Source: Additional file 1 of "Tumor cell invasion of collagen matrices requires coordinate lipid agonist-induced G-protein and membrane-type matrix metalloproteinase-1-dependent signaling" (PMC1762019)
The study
The authors test how the bioactive lipids lysophosphatidic acid (LPA) and sphingosine 1-phosphate, and matrix metalloproteinases, affect the behaviour of human tumour cell lines on flat substrates and in three-dimensional type I collagen gels.

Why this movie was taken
It belongs to a side-view time-lapse assay. HT1080 human fibrosarcoma cells were seeded on the surface of a 3.75 mg/ml type I collagen gel containing 1 µM LPA, inside a small square glass casing. After 30 min for attachment the casing was laid horizontally, so the camera looks parallel to the gel surface and cell monolayer and sees the gel depth from the side. No inhibitor was added. Single panel, greyscale, with no fluorescent marker described for this assay. The paper does not say which side of the frame is the monolayer. Images were taken every 10 min; the file covers 24 h (145 frames) of a 48 h experiment, and which 24 h is not stated. The related figure was taken at 10× magnification; no scale bar or clock is visible in the frames supplied.

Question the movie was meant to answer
What do HT1080 cells do at the surface of an LPA-containing collagen gel over time, and does their position relative to the gel change, how far and how fast?

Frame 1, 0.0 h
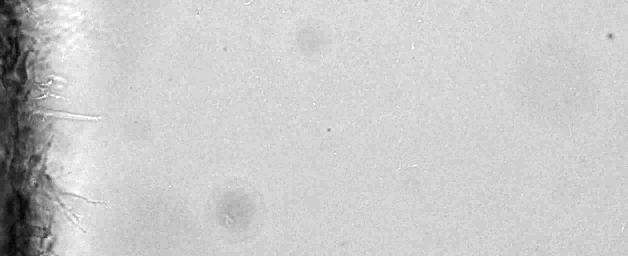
HT1080 fibrosarcoma cells sit on a dense type I collagen gel containing LPA, viewed edge-on so that movement into the matrix can be followed as depth. The dense, dark band is most likely the cell layer at the gel surface, because slender processes leave it toward an almost featureless expanse that I read as cell-free collagen.

In other work, LPA acts through G-protein-coupled receptors to drive Rac- and Rho-dependent protrusion and contraction, while integrins grip collagen fibres. HT1080 cells also carry MT1-MMP, which cleaves collagen at the cell surface and can open a path where the pores are too tight for the nucleus. The experiment asks whether cells given LPA in the gel, with no inhibitor, stay on the surface or enter it, and how far and fast.

Invasion seems to have begun already. One cell extends a long, straight process almost perpendicular to the surface, and a neighbouring group sends out thinner, bent processes with forked tips, as if probing the fibres. These could be protrusions from cells still anchored in the layer or whole elongated cells; the still frame cannot separate them. Since cells had only 30 min to attach before filming, this clip probably starts well into the 48 h.

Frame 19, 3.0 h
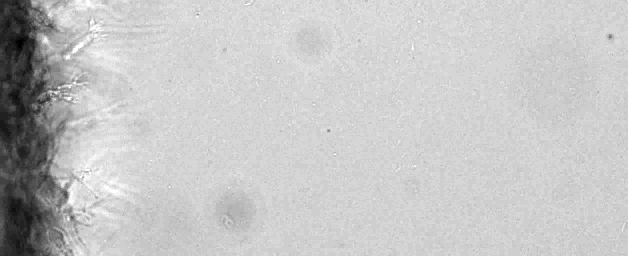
The HT1080 cells are probing the collagen in repeated cycles near the surface, while one cell already reaches clearly deeper. The long straight process shortens within 10 min and is gone by 20 min, so it was probably a retractable protrusion, although moving out of focus could contribute. Near that site another process grows out straight by 2 h, then shortens, and branched extensions replace it. This fits Rac-driven extension followed by Rho-driven pulling when adhesions fail.

Near the upper end of the layer, slanted processes lengthen from about 2 h, and by 3 h one spindle with a forked leading tip seems separated from the layer. It is probably a whole cell pulling its rear free, unless its tail lies out of focus.

The deepest reach belongs to a faint pair of straight parallel edges beside this spindle. It appears by about 1 h and lengthens inward until 3 h, to about a quarter of the frame width from the layer-side edge, whereas the sharp tips elsewhere end near one-sixth, where they began. Its paired edges and steady growth suggest the outline of an out-of-focus process. Other faint streaks lower down are harder to assign, and collagen fibres aligned by traction remain possible there. The dense layer also widens modestly, through cells entering or the surface shifting.

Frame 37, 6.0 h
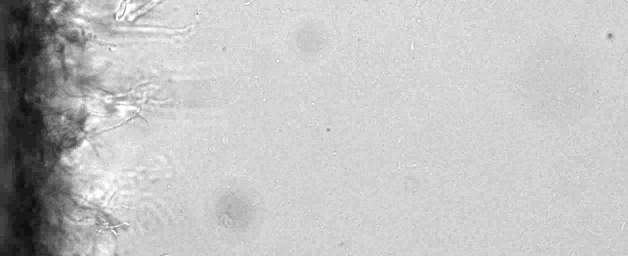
The HT1080 cells are now committing to the gel: whole bodies follow their protrusions inward. The spindle near the upper end of the layer supports this, because its rear end keeps moving deeper, by roughly its own length over the interval and mostly before 4.5 h. That makes it a cell that has left the layer, although it is partly out of view and another cell may overlap it.

Midway along the layer, a compact branched group opens by 4 h into a fan of long processes. Some branches then disappear while others persist, and the bright bodies shift deeper behind them. Probably branches with firm integrin grip survive and actomyosin pulls the cell along, with MT1-MMP perhaps widening the path; neither is visible here.

The deep faint process beside the spindle sharpens into a long process with a bent tip by about 3.7 h. It stays nearly stationary around 5 h, shortens slightly by 5.5 h and extends past its earlier depth by 6 h. That stepwise behaviour belongs to a cell testing its grip, not to a static fibre. The dense layer also spreads deeper and unevenly, suggesting that many cells are entering behind these leaders.

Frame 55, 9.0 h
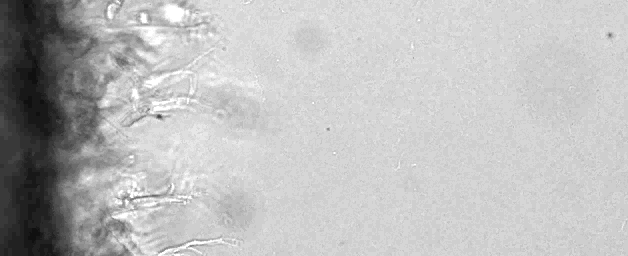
The HT1080 cells are completing the full mesenchymal step: extend, move the body forward, release the rear. The clearest case is the slanted process running from mid-layer to the branched group. It stays thin until about 7 h, thickens by 7.5 to 8 h as cell body probably flows into it, and by 9 h its rear lies free of the layer with a gap behind. That suggests rear adhesions resist for hours and then give way within about half an hour, probably under Rho-driven actomyosin contraction.

Toward the lower end, one cell's branched tip gains depth fairly steadily. Its neighbour steers: its process curves sideways by 7.5 h, but by 8 h points inward again and lengthens. The upper spindle, by contrast, barely advances.

The blurred shadow ahead of the middle group also moves deeper, so it is probably an out-of-focus cell. The dense band widens further, consistent with followers entering, although surface deformation could contribute. Fixed specks argue against frame drift.

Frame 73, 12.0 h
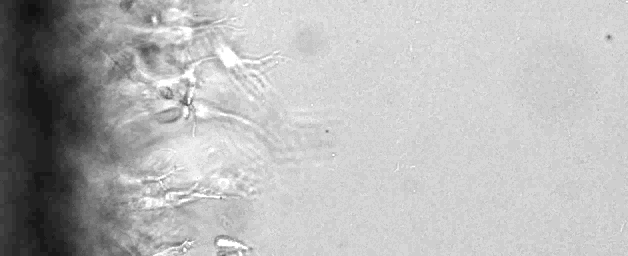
The HT1080 cells keep invading individually, with the front and rear of each cell out of step. Near the lower end, one cell frees its tail by 10 h and holds a long forked front until 10.5 h. The front then shortens while the rear keeps moving deeper, leaving a compact body by 12 h. This probably means contractility outpaced new adhesion, so the cell gained more at its back than at its tip. A branched process emerges behind it by 11.5 to 12 h, perhaps from a follower using the same path.

Midway, a rounded body narrows at a waist at 10 h, then its rear steps forward by 10.5 h and slows. Squeezing a nucleus through a tight collagen pore would fit, but overlapping cells could look similar.

Above it, a forked tip gains about a cell length, most clearly after 10.5 h. The faint streaks farthest ahead also deepen, supporting out-of-focus invaders, although aligned fibres remain possible. The dense layer broadens further, consistent with more cells entering.

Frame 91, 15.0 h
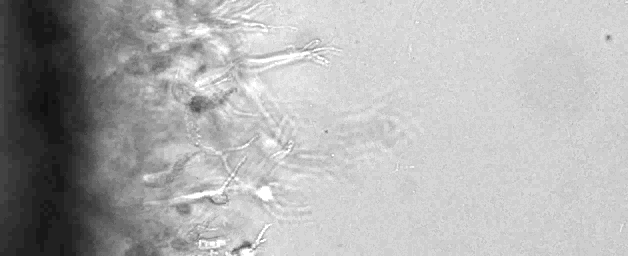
The HT1080 cells keep invading, and the leaders are now choosing direction as well as gaining depth. In the middle group, one cell grows a short sideways process that forks by 13 h, then lengthens quickly, curves inward by 13.5 h and splits into two long arms by 14.5 h. Its dark body barely follows, and by 15 h the stalk looks thin and beaded. Probably Rac-driven protrusion has outrun the nucleus, leaving a stretched stalk, though the stalk could be slipping out of focus.

The upper forked leader gains depth at an almost even pace through the interval. Fine branches at its tip come and go, with one briefly withdrawn after 14 h, and by 15 h several splay together as a thick shaft forms behind. Net advance therefore continues although single branches fail, as if the shaft follows whichever branch holds. Toward the lower end, a compact body emerges ahead of an elongated cell by 13.5 h, sends a process obliquely, then creeps deeper. The lowest cell rounds by 13 h and re-extends by 14.5 h; division is possible, but I cannot identify daughters.

The faint deepest front advances fairly steadily, strengthening the reading of out-of-focus invaders over aligned fibres.

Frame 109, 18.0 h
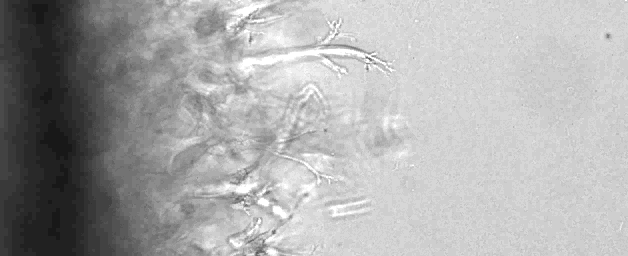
The HT1080 cells are still invading, but the front is no longer advancing together. The upper leader gains depth, fastest before about 16.5 h, then its shaft bends. By 17.5 h two side branches emerge behind the tip, and they fork and lengthen by 18 h. Its rear barely follows, so anchorage probably still holds the back while Rac-driven protrusion tests several directions.

The faint deepest cell, by contrast, stalls and becomes more compact, perhaps pausing at tight pores. Toward the lower end, a parallel-sided process deepens until 17 h, then slows, and by 18 h its front looks separate from the body. A thin stalk slipping out of focus is likelier than a severed front.

In the middle group, the beaded stalk fades while a dark thickening appears along a parallel strand and shifts toward the branch point. This could be cell body flowing in, or a second cell. A forked process grows inward beyond it from 17 h, while a neighbour extends sideways and folds into a hairpin, so not every gain is in depth.

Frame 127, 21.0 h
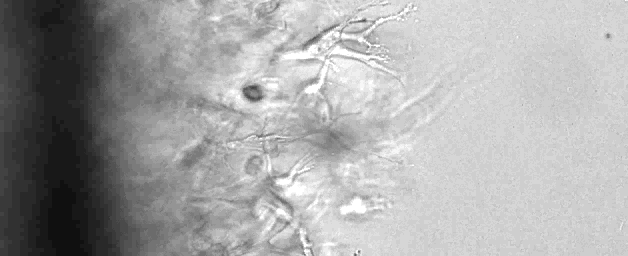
The HT1080 cells are repeating the invasion cycle, with rear retraction and new protrusion now in different phases across the front. The upper leader finally pulls its back forward: its rear deepens mostly between 18 and 19.5 h while its tip gains little, so anchorage has probably yielded to actomyosin contraction. It then spreads its effort, with a sideways branch appearing by 20 h and earlier side branches lengthening inward by 21 h.

In the middle group, the forked process lengthens until 20 h, then largely disappears by 20.5 h. Nearby, a dark blurred mass grows and shifts deeper with fine lines converging on it, perhaps an out-of-focus cell pulling on collagen, though the lines could be its own processes.

Faint oblique processes extend past the stalled deepest cell from about 19.5 h, so its pause was probably temporary, unless another cell made them. Lower down, the parallel-sided process condenses by 20 h and re-extends by 21 h. Behind the leaders, one cell becomes a compact oval by 20 h; mitotic rounding is possible, but no daughters appear.

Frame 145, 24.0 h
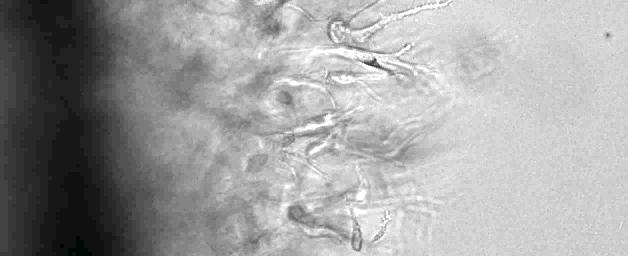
The HT1080 cells keep invading, and at least one has probably divided inside the gel. The compact oval behind the leaders stays rounded until about 21.7 h, shows two lobes by 21.8 h and becomes two adjacent bodies by 22.2 h. By 23.5 h one of them curves and appears to send a long process inward while the other stays round and small. This sequence fits cytokinesis with one daughter resuming protrusion first, although a second cell coming into focus could look similar.

The upper "leader" now resolves into at least two cells, so its branching was partly overlap. One keeps a rounded rear almost still while its process lengthens inward, so protrusion again precedes body movement. The other straightens into a forked spindle by 23 h. The sideways branch gives way by 23.5 h to a separate inward-pointing spindle, perhaps a third cell.

Midway, a thin process lengthens until 22.5 h and is gone by 23 h, while the blurred mass behind it shifts deeper. Farther ahead, a faint mottled body deepens, supporting an out-of-focus invader. Over 24 h, cells have moved from surface to gel individually, by intermittent steps.

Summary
HT1080 cells enter collagen by extending branched processes, gripping fibres, moving the body forward and releasing the rear. Rac and Rho signalling and MT1-MMP probably drive this, as in other work, but none is visible here. At 0 h, processes already leave the dense surface layer. Through 3 h most in-focus tips extend and retract with little net gain, while one faint process reaches deeper and one spindle seems to detach. By 6 h, bodies follow protrusions inward. At 9 h, a rear lies free of the layer after hours of apparent anchorage.

By 12 h, separate elongated cells lie well inside the gel. From 15 to 18 h, leaders branch, turn sideways and fall out of step, with one faint deep cell stalling. By 21 h, rears catch up and new processes form. At 24 h, many cells, several out of focus, fill a broad zone behind the leaders, and one has probably divided. The dense layer broadens throughout, to over four times its starting width. Followers entering probably explain this, though blur and surface deformation may contribute.

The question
The movie largely answers it. HT1080 cells leave the surface and invade individually. Counting out-of-focus cells, the front lies about one-sixth of the frame width from the layer-side edge at 0 h, one-third at 6 h, half at 12 h, two-thirds at 18 h and four-fifths at 24 h. In-focus tips reach about seven-tenths. The front therefore advances almost steadily, without clear slowing, although different cells lead. The in-focus gain is about 17 diameters of a rounded cell, or 0.7 per hour. If that cell is 15–20 µm across, a guess, this is roughly 11–14 µm per hour. Nearly fixed specks argue against drift.

The study's companion movies test proteolysis. With the broad metalloproteinase inhibitor GM6001, cells still extend processes, but the front stays within about one-fifth of the width and the layer does not broaden. With TIMP-3 the layer does not broaden either and few cells enter, whereas with TIMP-1 many cells invade deeply. That pattern suggests a membrane-type metalloproteinase, because TIMP-1 is a poor MT1-MMP inhibitor (PMC6359047). It does not name the enzyme. The need for LPA is untested by this movie and those inhibitor movies, because LPA is present in all of them, and absolute start time is unknown.

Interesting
First, front and rear are uncoupled: the upper leader extended until about 17.5 h, while its rear moved mainly from 18 to 19.5 h. Rear release or nuclear passage may limit speed. HT1080 nuclei deform, then recoil with bursts of speed in confining collagen (PMC6627020). I am moderately sure of the uncoupling, because cells overlapped. Membrane and nuclear labels, ROCK inhibition and varied pore size would separate these causes.

Second, invasion stays mostly inward although LPA was mixed into the gel and no gradient was deliberately imposed. Cells might break LPA down and create their own gradient, as reported in melanoma (PMC4196730). This is speculative; crowding, fibre alignment or starting at one surface could also explain it. Tests include a non-degradable LPA analogue, changed cell density, LPA measured by depth and fibre imaging.

Third, a cell that rounded by about 20 h becomes two adjacent bodies between 21.8 and 22.2 h, suggesting division within dense collagen. I am moderately sure. Many HT1080 cells stay elongated through mitosis in collagen (PMC4872764), so counting rounded cells would miss other divisions. A histone reporter with confocal imaging would confirm it and show whether daughters reuse the parent's path.

